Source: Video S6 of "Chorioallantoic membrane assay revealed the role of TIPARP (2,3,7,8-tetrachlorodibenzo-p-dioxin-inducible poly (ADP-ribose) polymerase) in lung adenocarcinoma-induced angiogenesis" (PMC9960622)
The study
The authors transplant human lung adenocarcinoma A549 cells, or organoids derived from such cells, onto the chorioallantoic membrane (CAM) of fertilised hen eggs, and examine the grafts, the chick vessels and the blood flow around them.

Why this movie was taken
It is the blood-flow recording for A549 cells transduced by retrovirus to overexpress TIPARP, a mono-ADP-ribosylating enzyme; A549-GFP cells are the control, filmed separately. Cells were dropped onto the CAM on embryonic day 10 and grafts were analysed on day 15 (the day is not stated for this movie itself). It is a single colour view taken with a TOKU Capillaro capillary-viewing microscope, with no fluorescent marker; the method lets moving red blood cells be seen inside vessels. In the companion A549-GFP movie the paper identifies a white mass as the transplanted cells; nothing is labelled here. The first and last frames show different views. No clock, scale bar or frame interval is given.

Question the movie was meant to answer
What are the vessels and the blood flow like at and around a graft of TIPARP-overexpressing cells?

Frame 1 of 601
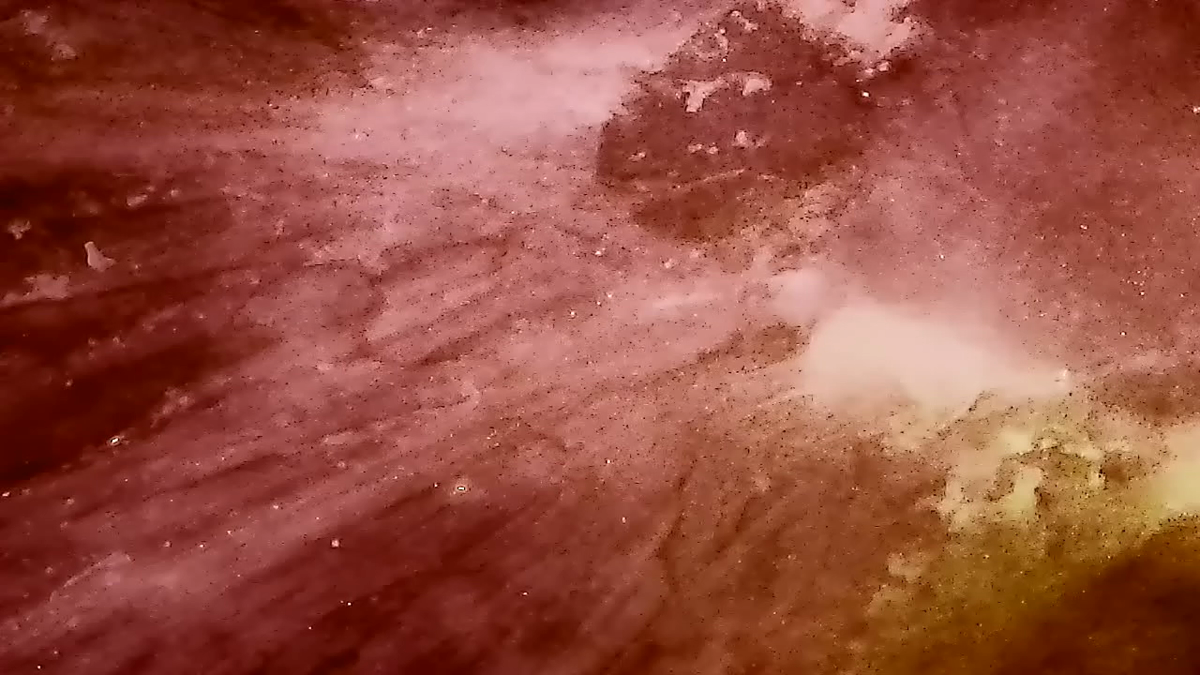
The chick chorioallantoic membrane is the embryo's breathing organ: its heart pumps nucleated red cells through arteries into a dense capillary plexus beneath the chorionic epithelium, where they take up oxygen, and veins return them. A549 cells placed on this surface depend first on diffusion; as a graft thickens, its oxygen-starved cells can stabilise HIF-1 and secrete VEGF, recruiting host vessels. In other work TIPARP promotes HIF-1α degradation, so overexpression might weaken that signal, but this movie alone cannot test that. It asks whether vessels reach the graft and carry moving blood.

Here haemoglobin supplies the contrast. Blood-rich tissue forms broad, dark streaks that run roughly toward a pale, opaque mass, probably the graft by analogy with the control movie, though thickened or scattering membrane could look similar. Between them, the close-up shows a few thin, dark, branching lines, plausibly small vessels joining one another, with diffuse edges. A compact dark patch near the mass may be pooled or leaked blood, or a congested vascular bed. Fine specks lie across vessels and tissue alike, so I don't read them as red cells. A single frame establishes neither flow nor its direction, nor whether any vessel enters the mass.

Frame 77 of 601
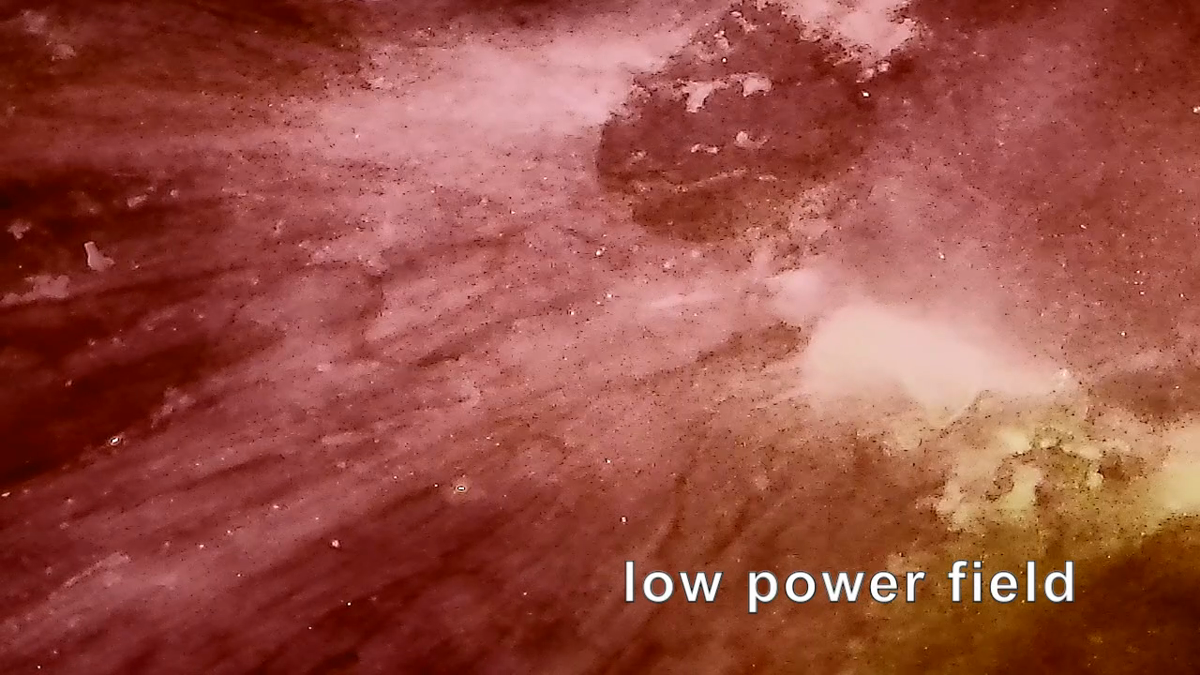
The membrane around the graft is alive with movement, although its layout stays fixed. Streaks, thin branching lines, dark patch and pale mass hold their places, but fine dark features stream over the streaked tissue toward the dark patch and the graft. They travel fastest along some thin streaks leading to the dark patch, roughly three times faster than elsewhere. Red cells are the obvious candidates: in other CAM recordings single erythrocytes appear as moving black dots, and the capillary plexus carries them as a sheet from arteriole toward vein (PMC6303259).

Not all of it need be blood. The stream covers pale tissue as well as streaks, and a few bright flecks drift too, one sliding over the dark patch and one, on the tissue beyond it, slowing as it goes. Bright flecks are unlikely to be red cells, so a thin layer of surface fluid probably contributes.

The dark patch keeps its outline, so there is no sign of blood spreading from it. The roughly spoke-like convergence of streaks could reflect host vessels arranged around the graft, or tissue drawn into radial folds by a contracting graft or healing membrane.

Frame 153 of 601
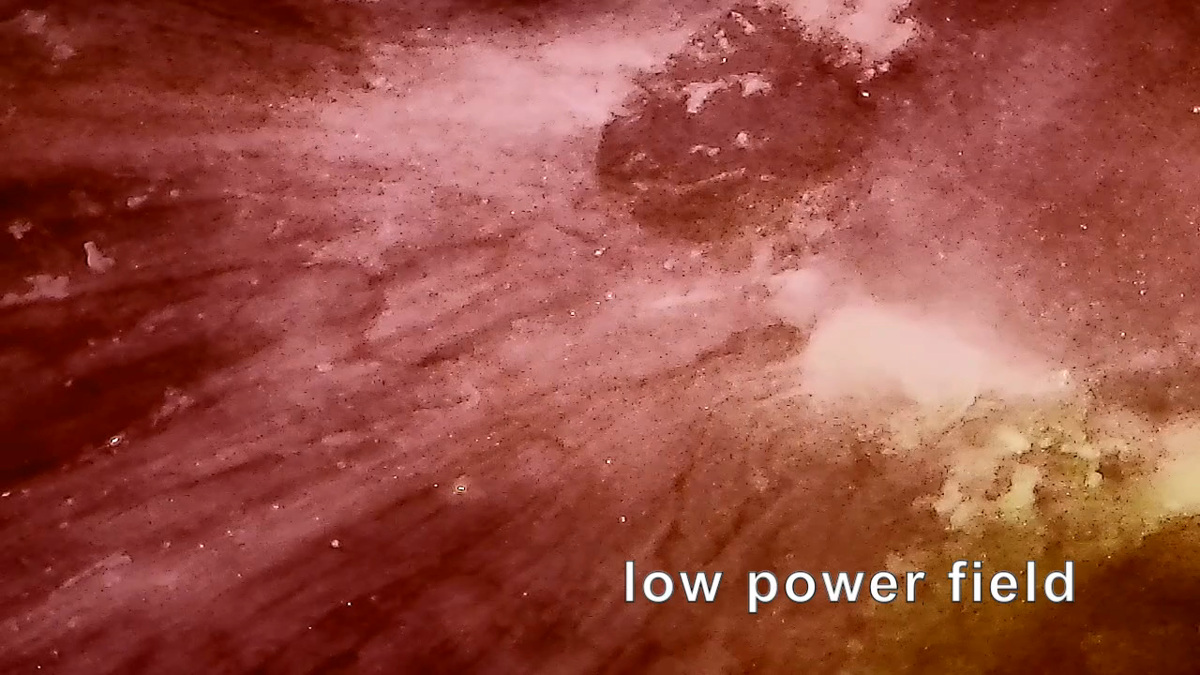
The stream of dark features continues toward the graft and can be followed from place to place. It runs along the streaks that lead to the dark patch, along the line approaching the pale mass, and through the tissue at the mass's lower edge. It has slowed: beside the dark patch the fastest features now cover roughly two-thirds of the distance per frame that they did before, while the slow stream near the far streaks has hardly changed. Blood slowing in small vessels would do this, and so would a film of surface fluid settling after being disturbed. The two bright flecks also slow as they drift, which favours fluid for at least part of the motion.

The thin dark lines themselves stay on fixed courses and keep their width. Their flickering darkness is therefore at least partly passing material, not just unstable image detail, but whether each line is a perfused vessel is not settled, because the movement spreads beyond the lines. Within the opaque mass no movement is visible, so blood entering it can be neither seen nor excluded.

The dark patch and pale mass keep their outlines, with no spreading blood or contraction. This interval shows no vessel growth and no effect attributable to TIPARP.

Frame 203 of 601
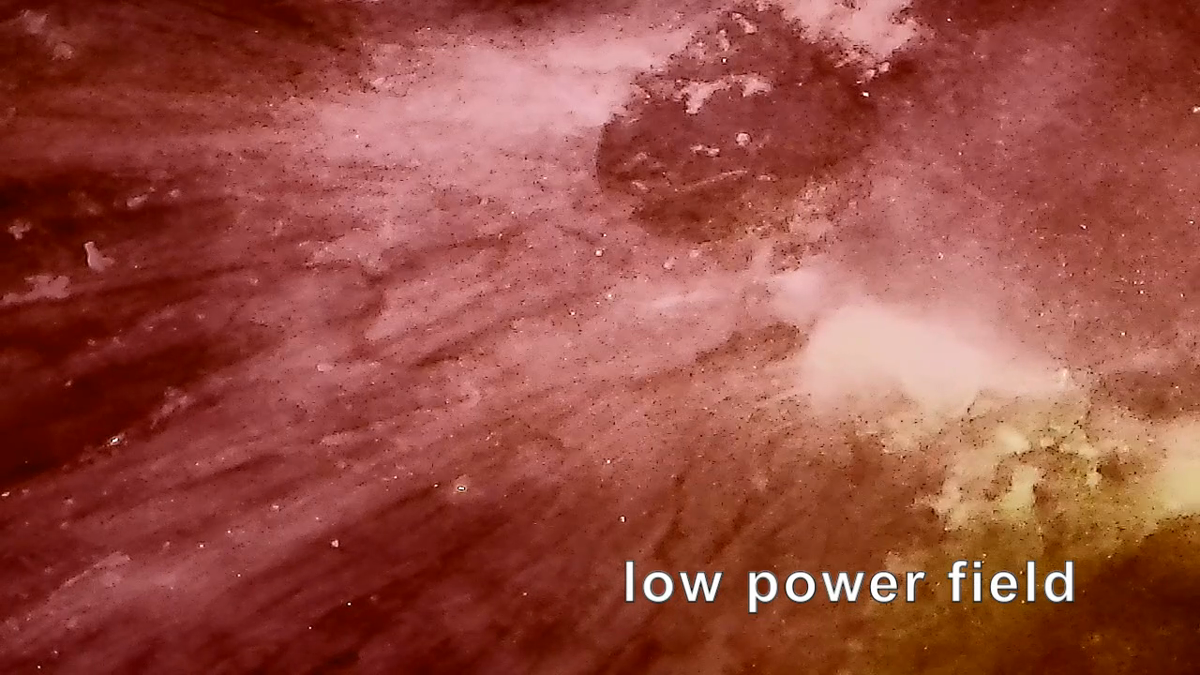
Material still moves past the small vessels beside the graft, in the same direction as before: along the streaks toward the dark patch, and toward the mass along its approaching line. Dark features advance in sequence rather than flickering in place, so image compression alone cannot account for them. Their steady one-way travel also rules out a to-and-fro pulsation of the tissue.

The branching line below the mass is different. Its darkness fluctuates, but no consistent direction emerges along it, so its perfusion stays open. The line approaching the mass remains continuous and similarly wide, so neither constriction nor collapse is evident, although its entry into the graft is unresolved.

The dark patch keeps its outline, which fits settled blood, a congested bed or simply less covered membrane better than rapid active bleeding. Vessel growth and remodelling generally take hours to days, so a stable layout in a short recording would say nothing about whether TIPARP altered angiogenesis.

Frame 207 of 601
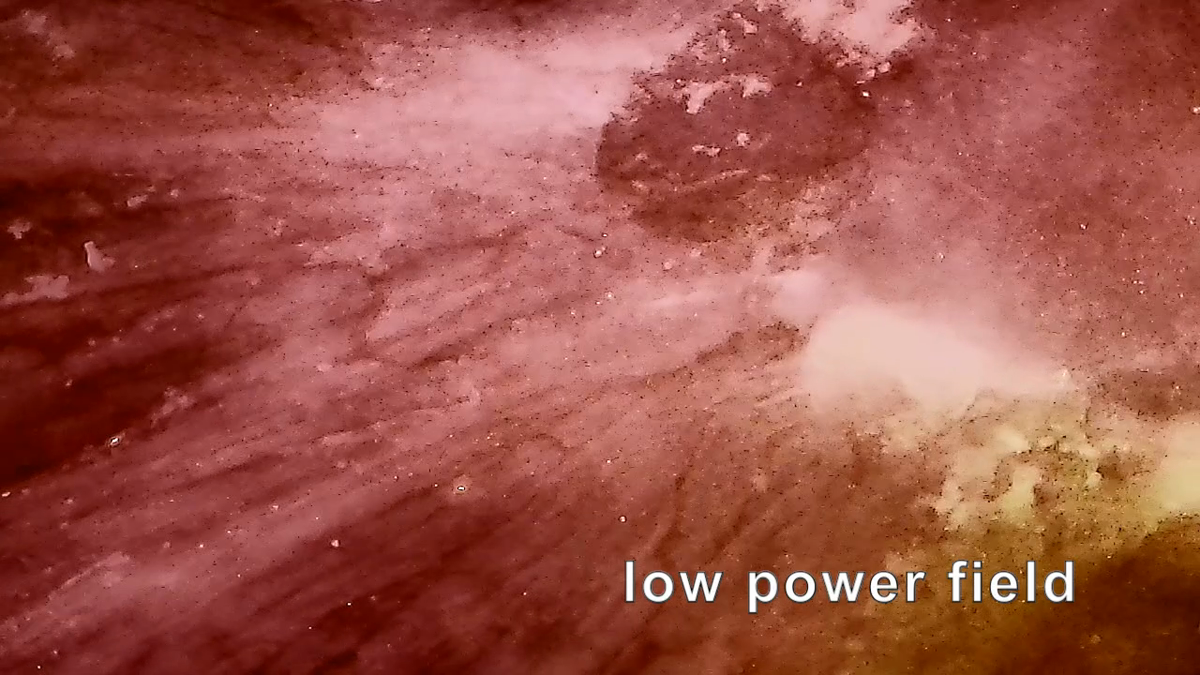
The blood-rich tissue lightens within these four frames, but its vessels are probably not emptying. The streaks, the dark patch and the tissue on the far side of the mass all become paler together, while nothing shifts or changes width. Loss of haemoglobin should lighten vessels first, in sequence or with the pulse; such a simultaneous change over separate beds points to camera exposure or lighting. The already bright mass barely changes. Four frames are too few to judge flow.

On the other side of the mass, the tissue is diffusely dark, with no distinct branching vessels. An unresolved capillary plexus, which in normal CAM forms a nearly continuous blood-filled sheet, could look like this, as could deeper blood seen through scattering tissue. The lack of visible vessels there is therefore not evidence of poor vascularisation, or of an effect of TIPARP.

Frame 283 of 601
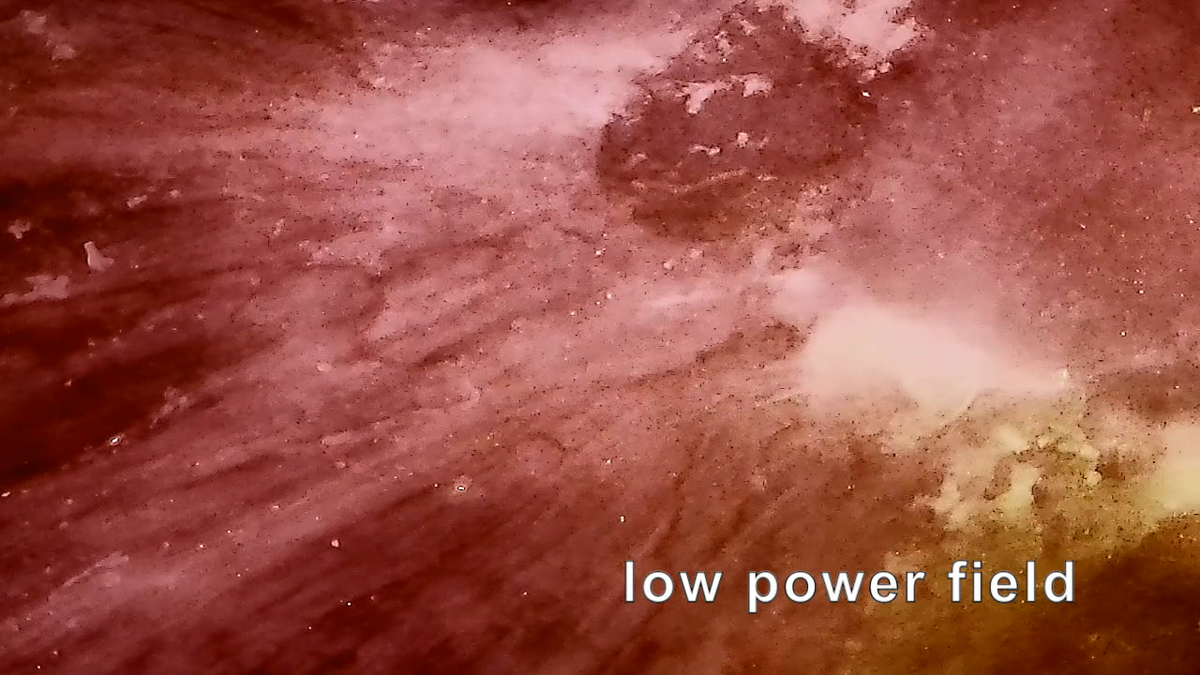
The stream toward the graft persists but is slower. Dark features still advance along the streaks that lead to the dark patch, at well under half to about half the pace of the opening interval, while those in the far streaks keep nearly their original pace. The motion along the line approaching the mass continues as a slow creep. A drop in perfusion near the graft could do this, yet a settling film of surface fluid would slow in the same gradual way, so I can't read it as failing circulation. One thin oblique line among the streaks seems to carry features the opposite way, back from the graft, as a neighbouring vein would; the signal is weak.

The line beside the mass broadens into a darker, irregular segment just before the pale edge. This could be a dilated venule, several overlapping small vessels or a little stagnant blood. Its apparent end there doesn't prove that it stops, because opaque tissue would hide a vessel passing underneath.

Fine pale striations also fan out from that edge. Lacking haemoglobin contrast, they are more likely stretched matrix or folds than filled vessels, which gives tentative support to traction contributing to the radial pattern.

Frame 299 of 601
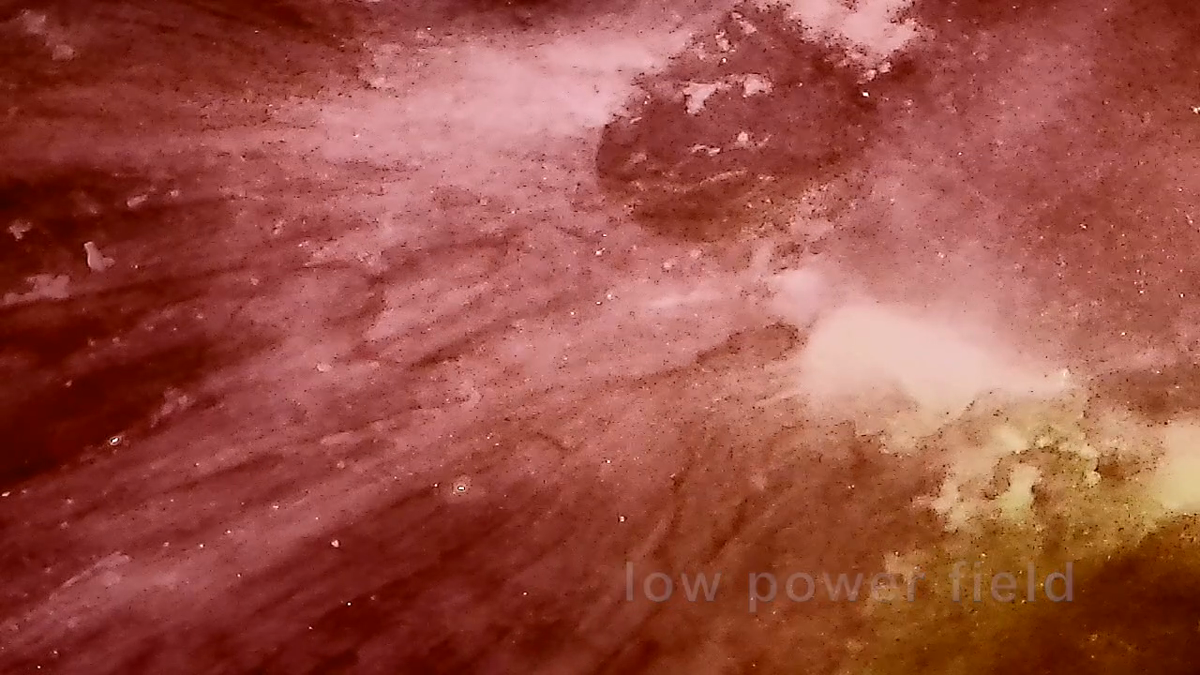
The membrane keeps its layout through this short interval as the caption fades, while slow movement over it goes on. Dark features continue to creep along the streaks toward the dark patch, and a bright fleck on the tissue beyond the patch is still edging along, so this is a live recording and not a held image. The crisper look of two thin lines is shared by the bloodless tissue between them and isn't filling with red cells.

So the fixed outline of the dark patch is real evidence that no blood has spread from it during the first view. Something also travels across the membrane toward the graft, most plausibly red cells in the superficial plexus together with particles in surface fluid. The recording does not separate these, and no movement is visible within the opaque mass, so this view shows motion around the presumed graft without proving perfusion of it or any effect of TIPARP.

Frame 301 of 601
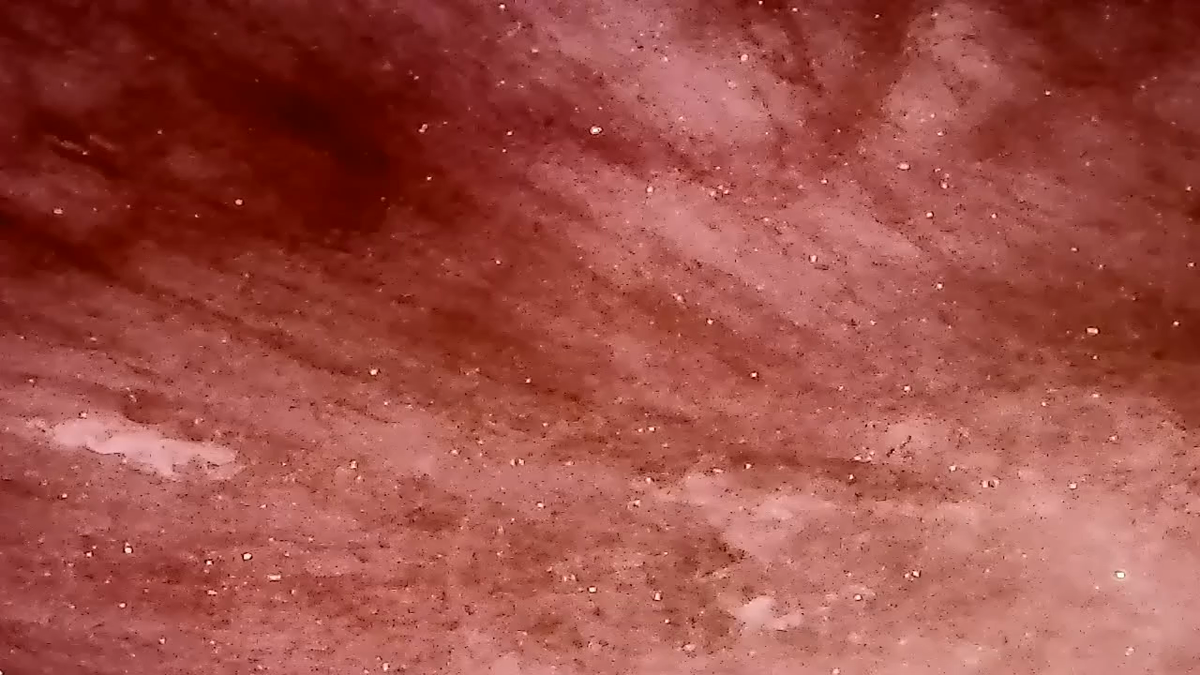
The membrane did not change here: the recording cuts to another view, with no landmark I can match to the first, so no difference between them can be read as vessel growth, bleeding or graft loss. It may be another part of the membrane or a closer look at the same area, and without a scale vessel calibres cannot be compared.

In this view, blood-rich tissue forms a deep, diffuse dark area that grades into roughly parallel oblique streaks. Its soft edge suggests blood beneath scattering tissue, perhaps a large vein or congested bed, though a leak or shadowed fold could look similar. Dark bands near the upper edge seem to converge in a fork, plausibly a vessel junction. The large opaque mass is absent; only small pale patches remain, which could be graft cells, matrix or thickened epithelium. So I can't say whether these vessels serve the graft. Flow must be judged afresh, from red-cell movement within this view.

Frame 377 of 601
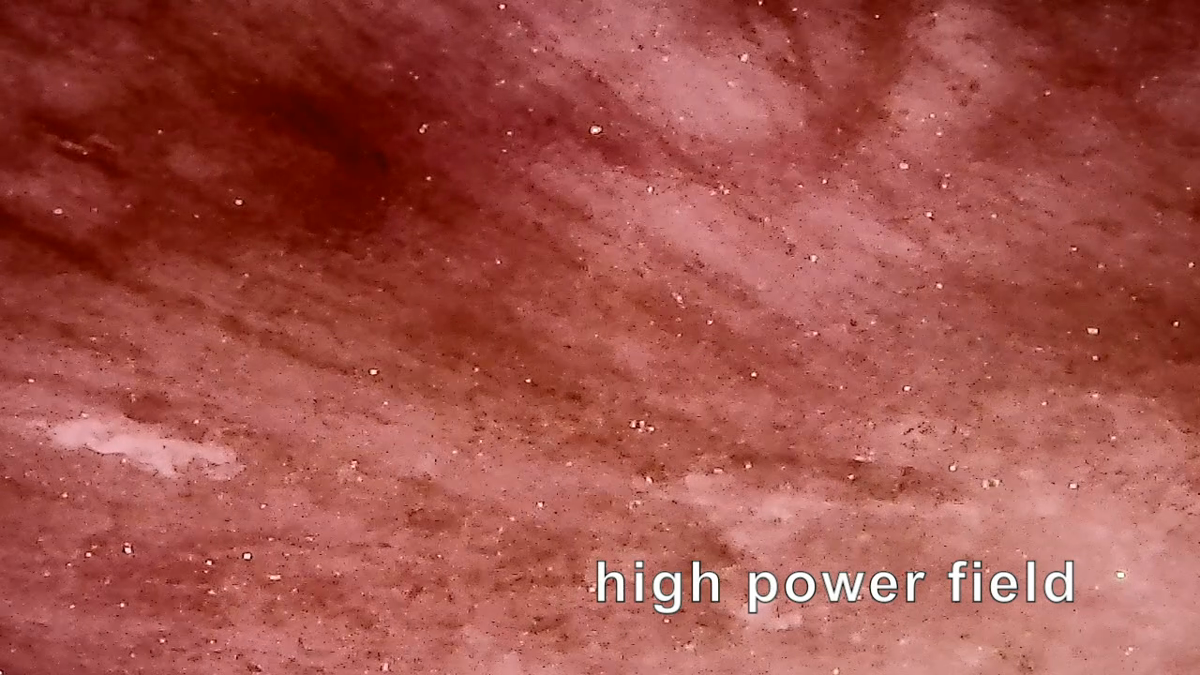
Blood is flowing through the oblique streaks: they are narrow perfused vessels running nearly parallel. Dark clusters, as expected of red cells separated by plasma, advance along fixed courses, moving about a vessel width or slightly less every two frames. Along the streak bordering the deep dark area, and in one crossing the pale strip beside it, they run toward the middle of the field. In a near-parallel streak between these two they run the opposite way, at similar speed. Folds, settled blood, tissue motion or compression could not send neighbours in opposite directions. Paired counter-flow is what arterioles and venules lying side by side would give; in other work CAM arteries and veins interlace closely (PMC6303259), though which is which can't be told here.

A broader, slower stream also crosses the field toward the dark tissue beyond the fork. It cuts across the grain of the streaks and carries bright specks along with dark features, so it is probably surface fluid, at least in part.

The caption calls this a high-power field, which favours a closer view over a change in the tissue, although its position relative to the graft remains unknown. The deep dark area does not spread, so active bleeding is not evident. The flow shows that vessels here are perfused, not how TIPARP affects them.

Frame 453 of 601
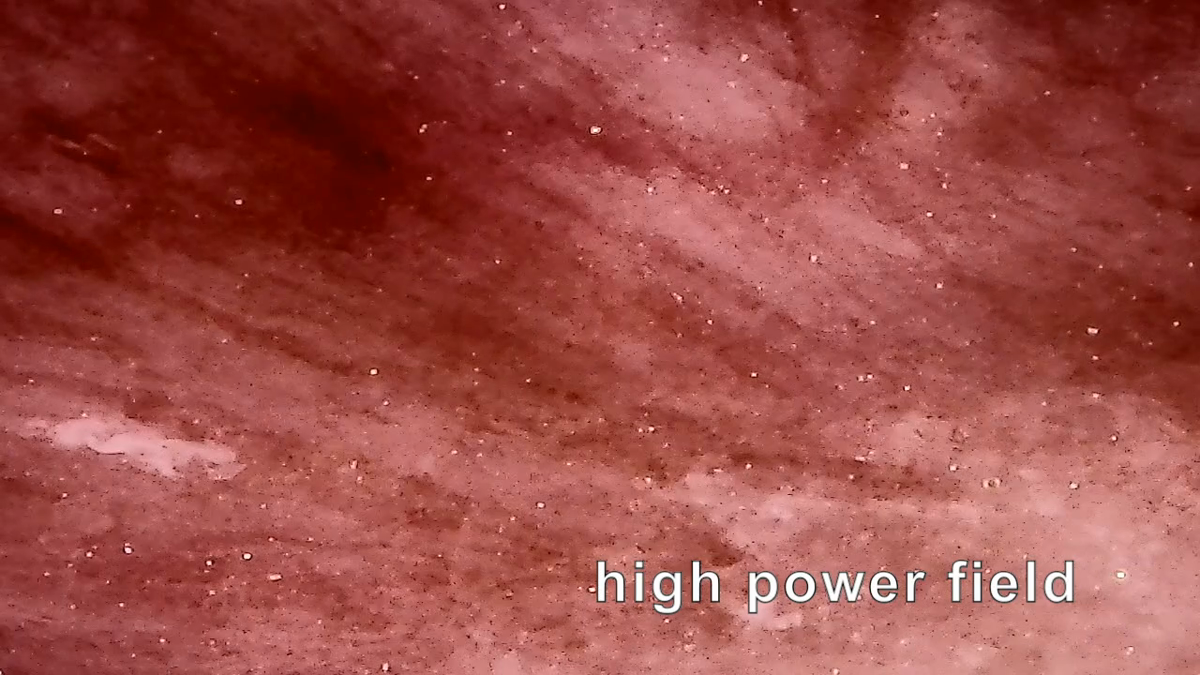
Red cells keep running through the oblique vessels at an unchanged pace while the blood-rich tissue gradually darkens. The counter-flow persists too: the vessel beside the pale strip and the streak bordering the deep area still carry blood toward the middle of the field, and their near-parallel neighbour carries it back. Steady speed and direction argue against a vessel filling up because its drainage has failed.

The darkening is strongest in the broad zone on the side away from the deep area, mainly in the second half, and the deep area darkens too, while the palest tissue does not. More red cells in the plexus could do this, but the tint also shifts across the whole field, so changing exposure or illumination is at least as likely. It does not advance as a front, which argues against blood spreading from a leak.

The slower stream across the field loses speed while the vessels do not. It carries several bright specks past fixed ones; these are probably debris, since red cells should look dark. Two movements that change independently are most simply explained as blood within vessels and fluid moving over the surface.

